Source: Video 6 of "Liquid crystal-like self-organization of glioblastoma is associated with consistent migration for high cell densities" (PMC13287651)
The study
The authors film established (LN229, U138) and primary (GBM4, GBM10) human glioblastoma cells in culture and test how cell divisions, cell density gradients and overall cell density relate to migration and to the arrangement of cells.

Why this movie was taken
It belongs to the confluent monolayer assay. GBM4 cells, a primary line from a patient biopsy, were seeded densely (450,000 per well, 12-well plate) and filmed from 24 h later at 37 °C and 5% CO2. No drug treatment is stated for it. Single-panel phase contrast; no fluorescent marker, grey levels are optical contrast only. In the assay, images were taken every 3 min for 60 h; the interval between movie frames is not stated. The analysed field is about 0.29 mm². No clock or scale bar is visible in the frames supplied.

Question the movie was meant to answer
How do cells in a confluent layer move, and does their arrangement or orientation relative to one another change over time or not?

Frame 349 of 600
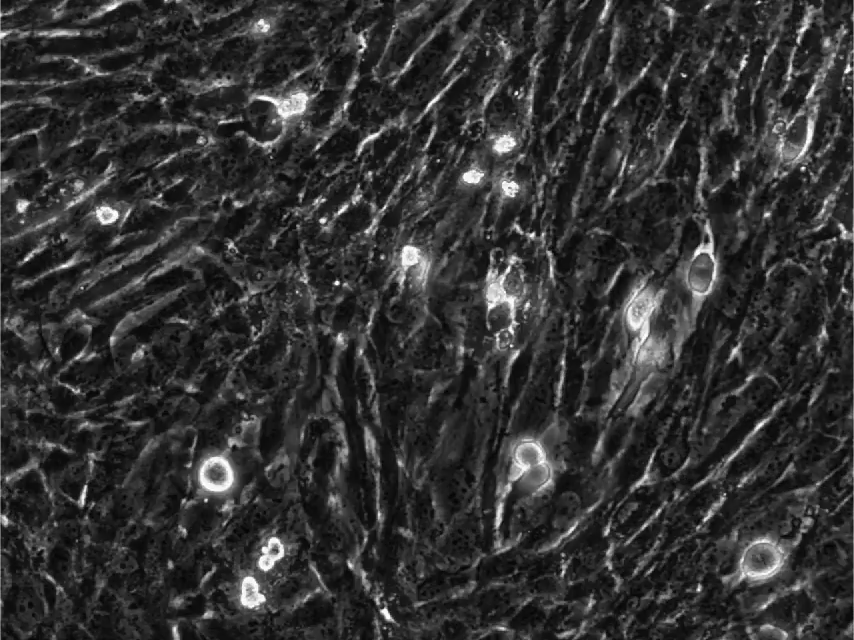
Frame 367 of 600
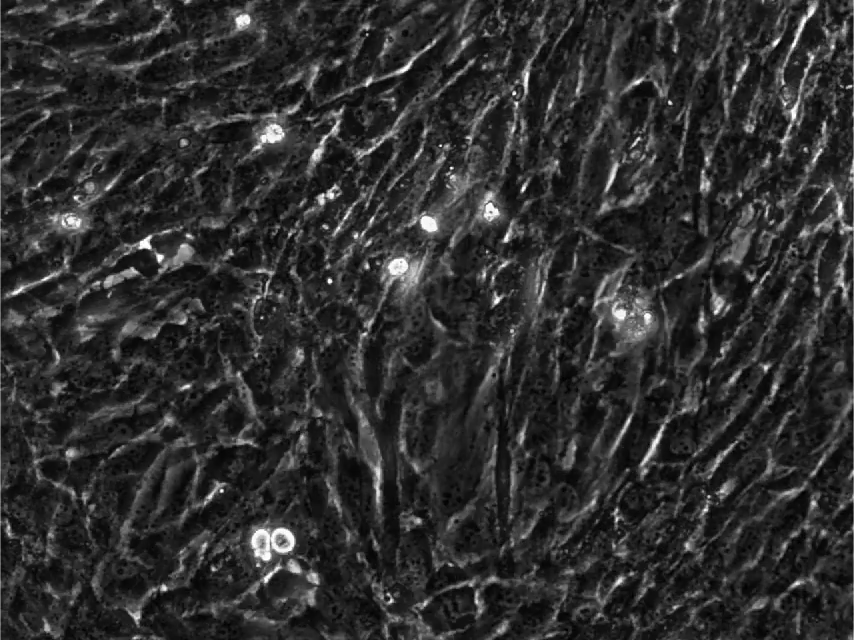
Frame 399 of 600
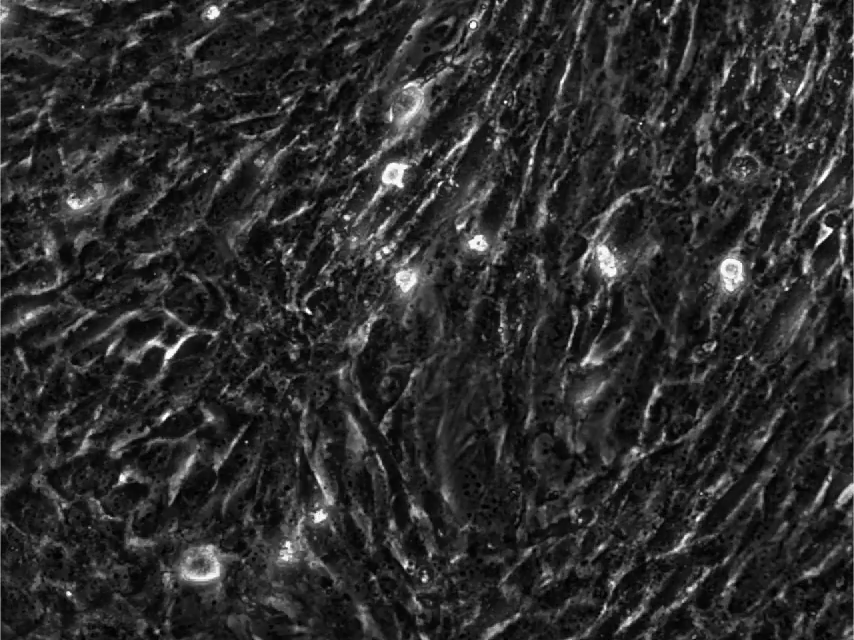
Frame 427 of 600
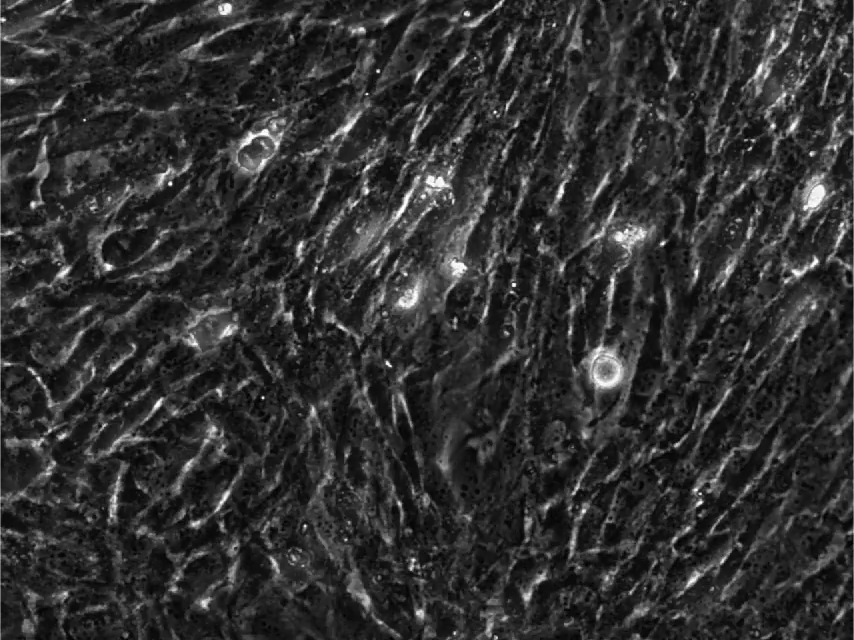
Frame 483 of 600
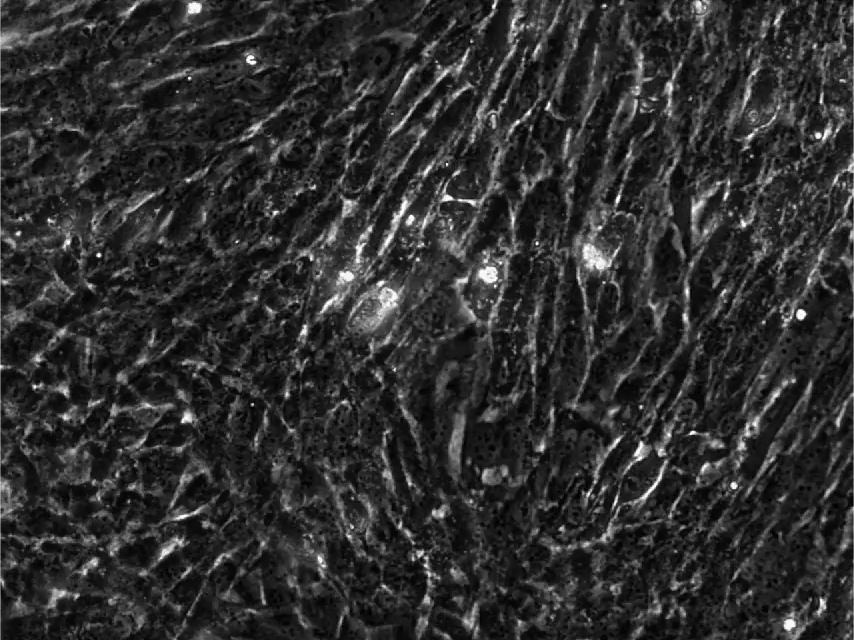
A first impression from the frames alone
Moving corpses slow down and collect at the central fan, so the apparent death hotspot may partly reflect transport. A compact body moves down the slant quickly from about 342 to 427, then advances only a small fraction as fast through 599, stalling near the convergence zone. Another group of remains has crept from the upper centre toward the same zone since frame 1. The summary suggests local death near the fan. These tracks offer a different cause: streams deliver dead material to a place where directed motion ends. Some deaths were seen there, so both may act. The general slowing of the layer (about half) seems smaller than this body's slowing.

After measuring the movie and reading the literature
Drifting cell remains reverse course, then stall
In one crowded brain-tumour cell layer, one dead-looking body that seemed to be carried down to a collection point had earlier travelled up through that same area and turned back, so its late stall is not good evidence that remains are delivered there and trapped.

The test that would settle the question, true birthplace against resting place for every corpse in several fields, could not be run: one usable field, fragmented tracks, and no death marker. The delivery reading is therefore unsupported, not disproved.

The first reader saw one bright compact body slide down a confluent glioblastoma layer and stall, and proposed that streams deliver dead cells to a fan-shaped zone. The slowdown is real in 1 of 1 bodies: net 1.26 px/frame in frames 345-427 and 0.25 in 427-600, against a layer median that falls only about 10%. It is mainly a loss of direction; frame-to-frame path speed hardly changes (1.62 vs 1.57).

Followed backwards, the same body is present at frame 1 in the lower half. It climbs through the supposed collecting zone, lingering at the lower edge in 180-215, then crossing at 3.9 px/frame in 215-240. It turns near frame 340 and comes back. The reader saw the return leg. The zone was not a fixed trap for this body, though conditions may have changed by its second visit.

Nor does the zone stand out during the stall. Orientation is as coherent as elsewhere, 0 of 6 epochs had a half-integer defect there, and divergence and flow speed are ordinary.

Several measurements go the other way. Bodies in the zone slowed more than others late on (0.81 to 0.50 px/frame inside, 0.81 to 0.72 outside; overlapping windows). Flow enters from above with little below, and the zone was convergent in frames 200-400 (3rd percentile). In the narrow zone 4 of 44 bodies start and 7 end. In the wider area, however, 16 start and 13 end, and mean distance to the centre barely changes, 253 to 248 px. A weak transport contribution therefore remains possible.

My reading, at about 60%, is that local cell movement carried this body up and then back, and that it stalled as the layer crowded. Its velocity tracks local flow in 4 of 5 epochs, but its own image contributes to that flow, and in 427-600 the integrated flow even points the other way in y. Contact with a rounded or vacuolated neighbour may have held it. Death, engulfment and the cause of the stall are untested. Picking a body after a fast run also exaggerates the contrast: 3 of 11 long tracks slow more than fivefold.

No other movie could test repetition (0 of 3). The paper already reports antiparallel streams; its text searches and Figs 5-7 gave nothing on remains, and Figs 1-4 were not opened. What is new is one body's round trip, a small case showing that a resting place need not be a birthplace.

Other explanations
1. Delivery to a convergent zone as the main cause (about 15%). For: mean flow enters from above (+0.23 to +0.24 px/frame in y over 342-600) with about 0 below; the zone was at the 3rd percentile of divergence (convergent) in 200-400 and 6th over the movie; in the narrow zone 4 of 44 bodies start and 7 of 44 end, 3 entering and 0 leaving; and the zone-specific late slowing above. Against: A crossed northward; in the wider area 16 of 44 start and 13 of 44 end, 1 entering and 4 leaving; mean distance to the zone centre is 253 px at start and 248 px at end; divergence is ordinary in 342-427 (41st percentile) and 427-600 (62nd). A check splits A, counting it from frame 238 and again from 494.
2. Local attachment or engulfment by a neighbour (about 20% as main cause, more as a contributor). A rounded or vacuolated cell abuts A at 446-452 and 493-514, and a nearby body turns granular over 430-600. Needs membrane and death markers; cannot be run here.
3. Selection of a fast episode followed by regression (likely contributes to any of these). In 11 long tracks of this movie, the ratio of the fastest 43 frames to the next 86 ran 0.6-8.3, with 3 of 11 above 5; A may be among them. 
4. Identity switch (about 5%, within 342-600; 10-15% over the whole history). The quick move of about 40 px at 56-58 was followed frame by frame.

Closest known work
Nearest opened: PMC13287651 (opened in part). Same culture, antiparallel streams, nematic order; motion in both directions is therefore already known. What is left is one dead-looking body riding up and then back. PMC10112887 (opened, selected passages): a simulation, citing Saw et al. 2017, in which cell extrusion correlates with nematic defects; it concerns where cells are lost, not later transport, and here no defect was found at the zone. Abstract only: PMC10019763 (myoblast active nematics and multilayering) and PMC5712531 (engulfment by non-professional phagocytes). Three searches returned no paper that follows corpse transport in a glioma monolayer, a limited search.

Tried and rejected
Fixed-waypoint tracking of A misplaced it at 492-502; replaced by the automatic track. Low-threshold blob tracking gave mostly cell edges. Virtual tracers were not a valid null: no PIV tracer reached 0.8 px/frame, and the script then crashed. The first cross-movie run returned nothing and was rerun. Video 8 and 9 slowdown distributions were not used as controls because their tracks mix cell types. Births against rests were counted in one field but not tested statistically.

